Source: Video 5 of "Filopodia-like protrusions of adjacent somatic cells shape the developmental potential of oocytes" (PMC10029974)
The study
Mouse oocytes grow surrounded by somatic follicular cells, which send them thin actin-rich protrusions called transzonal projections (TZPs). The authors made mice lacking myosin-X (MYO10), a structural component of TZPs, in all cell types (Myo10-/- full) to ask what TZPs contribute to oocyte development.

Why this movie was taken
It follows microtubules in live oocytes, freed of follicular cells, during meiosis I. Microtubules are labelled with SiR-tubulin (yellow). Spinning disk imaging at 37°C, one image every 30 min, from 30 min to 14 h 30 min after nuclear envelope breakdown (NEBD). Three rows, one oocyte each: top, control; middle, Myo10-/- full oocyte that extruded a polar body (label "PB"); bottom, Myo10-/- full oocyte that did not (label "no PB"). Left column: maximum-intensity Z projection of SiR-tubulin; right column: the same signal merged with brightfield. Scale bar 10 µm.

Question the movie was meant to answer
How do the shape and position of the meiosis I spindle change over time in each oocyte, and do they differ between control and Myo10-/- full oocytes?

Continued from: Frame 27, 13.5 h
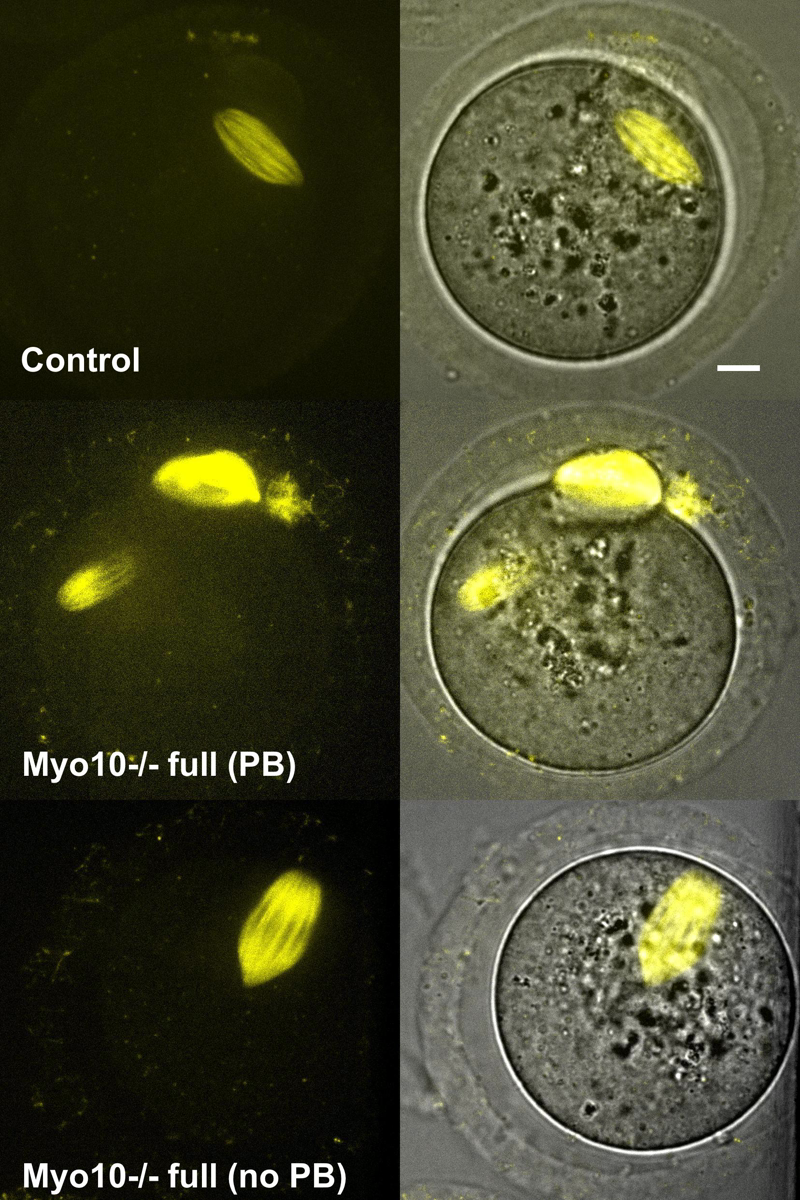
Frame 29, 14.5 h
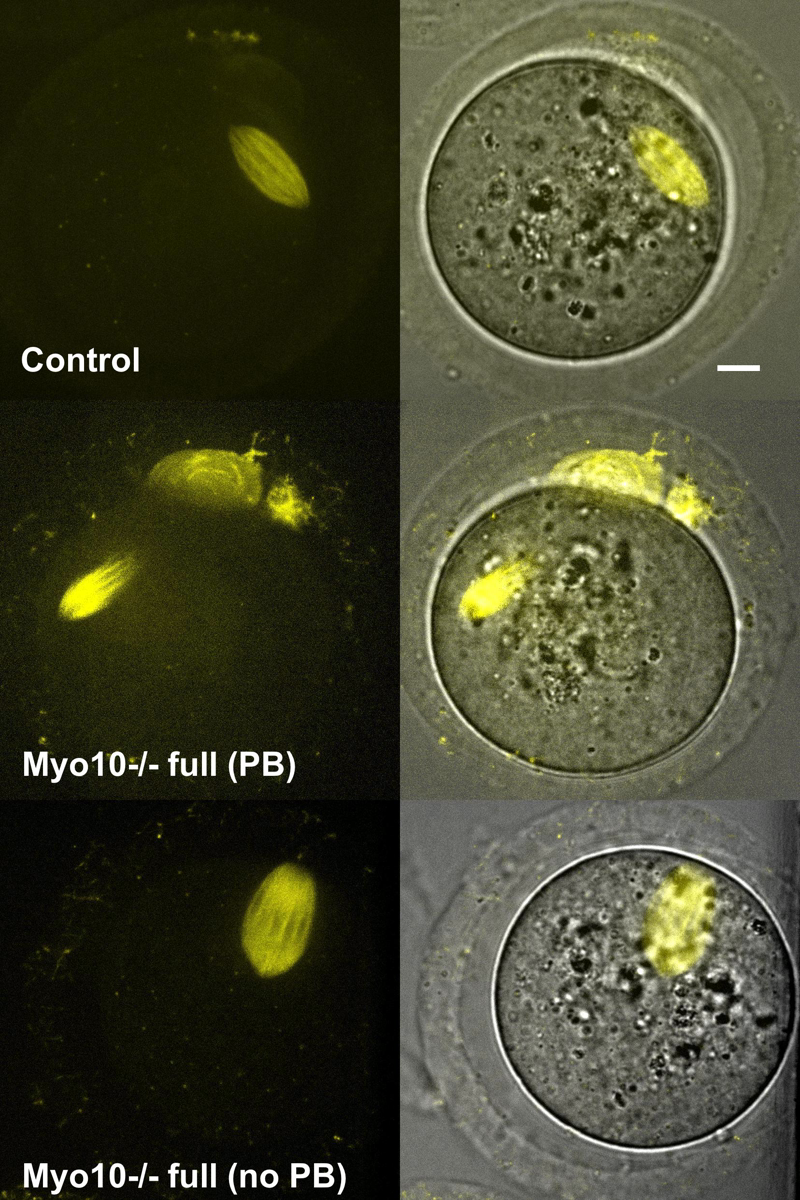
The no-PB oocyte ends the movie still in meiosis I, its spindle intact about 6 h after the others divided. The spindle swings 10–15° toward its earlier orientation and shortens in projection from about 30 to 27 µm at nearly unchanged width, so tilt alone could explain its blunter look. Its SiR-tubulin signal falls by roughly 30% in the same hour, the first clear dimming since the arrest began; this may be microtubule loss, though a change in dye or focus is not excluded. With no anaphase or bulge despite a pole near the cortex, the defect in this cell is in division rather than spindle assembly or migration.

The Myo10-/- PB egg's spindle brightens, sharpens and reaches about 24 µm, further supporting its return into the imaged volume. Between 13.5 and 14 h its polar body loses its refractile border while the dense microtubule mass opens into curved bundles, which then dim to faint arcs. This repeats what the control polar body did earlier, and probably marks degeneration with microtubule disassembly.

The control keeps its meiosis II barrel, which shifts about 5 µm farther around the egg. Only larger numbers of oocytes can show whether the arrest is due to MYO10 loss.

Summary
Mouse oocytes build an acentriolar spindle around the chromosomes, move it to the cortex and divide asymmetrically. All three oocytes began with a microtubule ball at 0.5 h. Both Myo10-/- oocytes started off-centre and partly recentred by 3.5 h, when all three had elongated spindles. From about 4–4.5 h the spindles left the centre led by one pole, probably driven by cytoplasmic actin. The control and no-PB spindles came within about 8 and 4 µm of the membrane by 7.5 h, while the PB spindle probably turned end-on.

The PB oocyte formed a polar body bulge at 8 h and the control by 8.5 h. Both then assembled a second spindle. The control kept its barrel beside the cortex, consistent with metaphase II arrest; the PB egg's spindle blurred to a haze that crossed the egg from 10.5 to 12 h and sharpened again by 12.5 h, probably because the egg rolled or the spindle slid along a hidden cortex. Both polar bodies later lost their refractile border and microtubules, at 11.5 h in the control and from 14 h in the PB oocyte, probably by degenerating. The no-PB oocyte kept a bundled meiosis I spindle to 14.5 h, rocking back and forth and dimming in the last hour without anaphase.

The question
The movie answers this clearly for each oocyte but only partly for genotype. Frames 0.5–3.5 h show ball-to-spindle conversion in all three, slightly later in the no-PB oocyte, with shorter mutant spindles (about 24 versus 28 µm). Frames 3.5–7.5 h show off-centre movement in all three, although tilt obscures the PB spindle's length and path. Control and PB oocytes divide at 8–8.5 h; frames 11.5 and 14.5 h show the no-PB spindle near the cortex but undivided. No consistent mutant defect in spindle shape or migration appears. The clear difference is failed division in one mutant, which larger numbers must link to MYO10 loss.

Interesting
1. Tubulin-positive filaments fill the zona around both mutants at 0.5 h but are sparse around the control, then largely fade by 3.5 h. In other work, most normal mouse TZPs contain microtubules alongside actin (PMC13200047). Follicular cells may therefore make microtubule-containing protrusions without MYO10. The observation is clear; their identity and any genotype link are uncertain with one oocyte per row. Imaging intact follicles with a membrane marker restricted to follicular cells, plus actin and tubulin labels, would test this.

2. Both mutant microtubule masses start off-centre, then move inward. Oocytes growing without MYO10 may position the nucleus poorly yet retain centring forces. Confidence is low with two cells. Nuclear position could be measured before NEBD in many oocytes, and actin or microtubules perturbed during recentring.

3. The no-PB spindle stays bundled for about 6 h after the others divided. A companion H2B-GFP movie of another undivided Myo10-/- full oocyte shows chromosomes gathered in a metaphase-like plate for hours, so gross failure of alignment is an unlikely cause. Persistent checkpoint signalling from subtle attachment faults, or weak APC/C activation, could hold it there. Arrest is well supported, its cause is not. Imaging kinetochore MAD2 and cyclin B1 or securin loss, then inhibiting MPS1, would separate these.

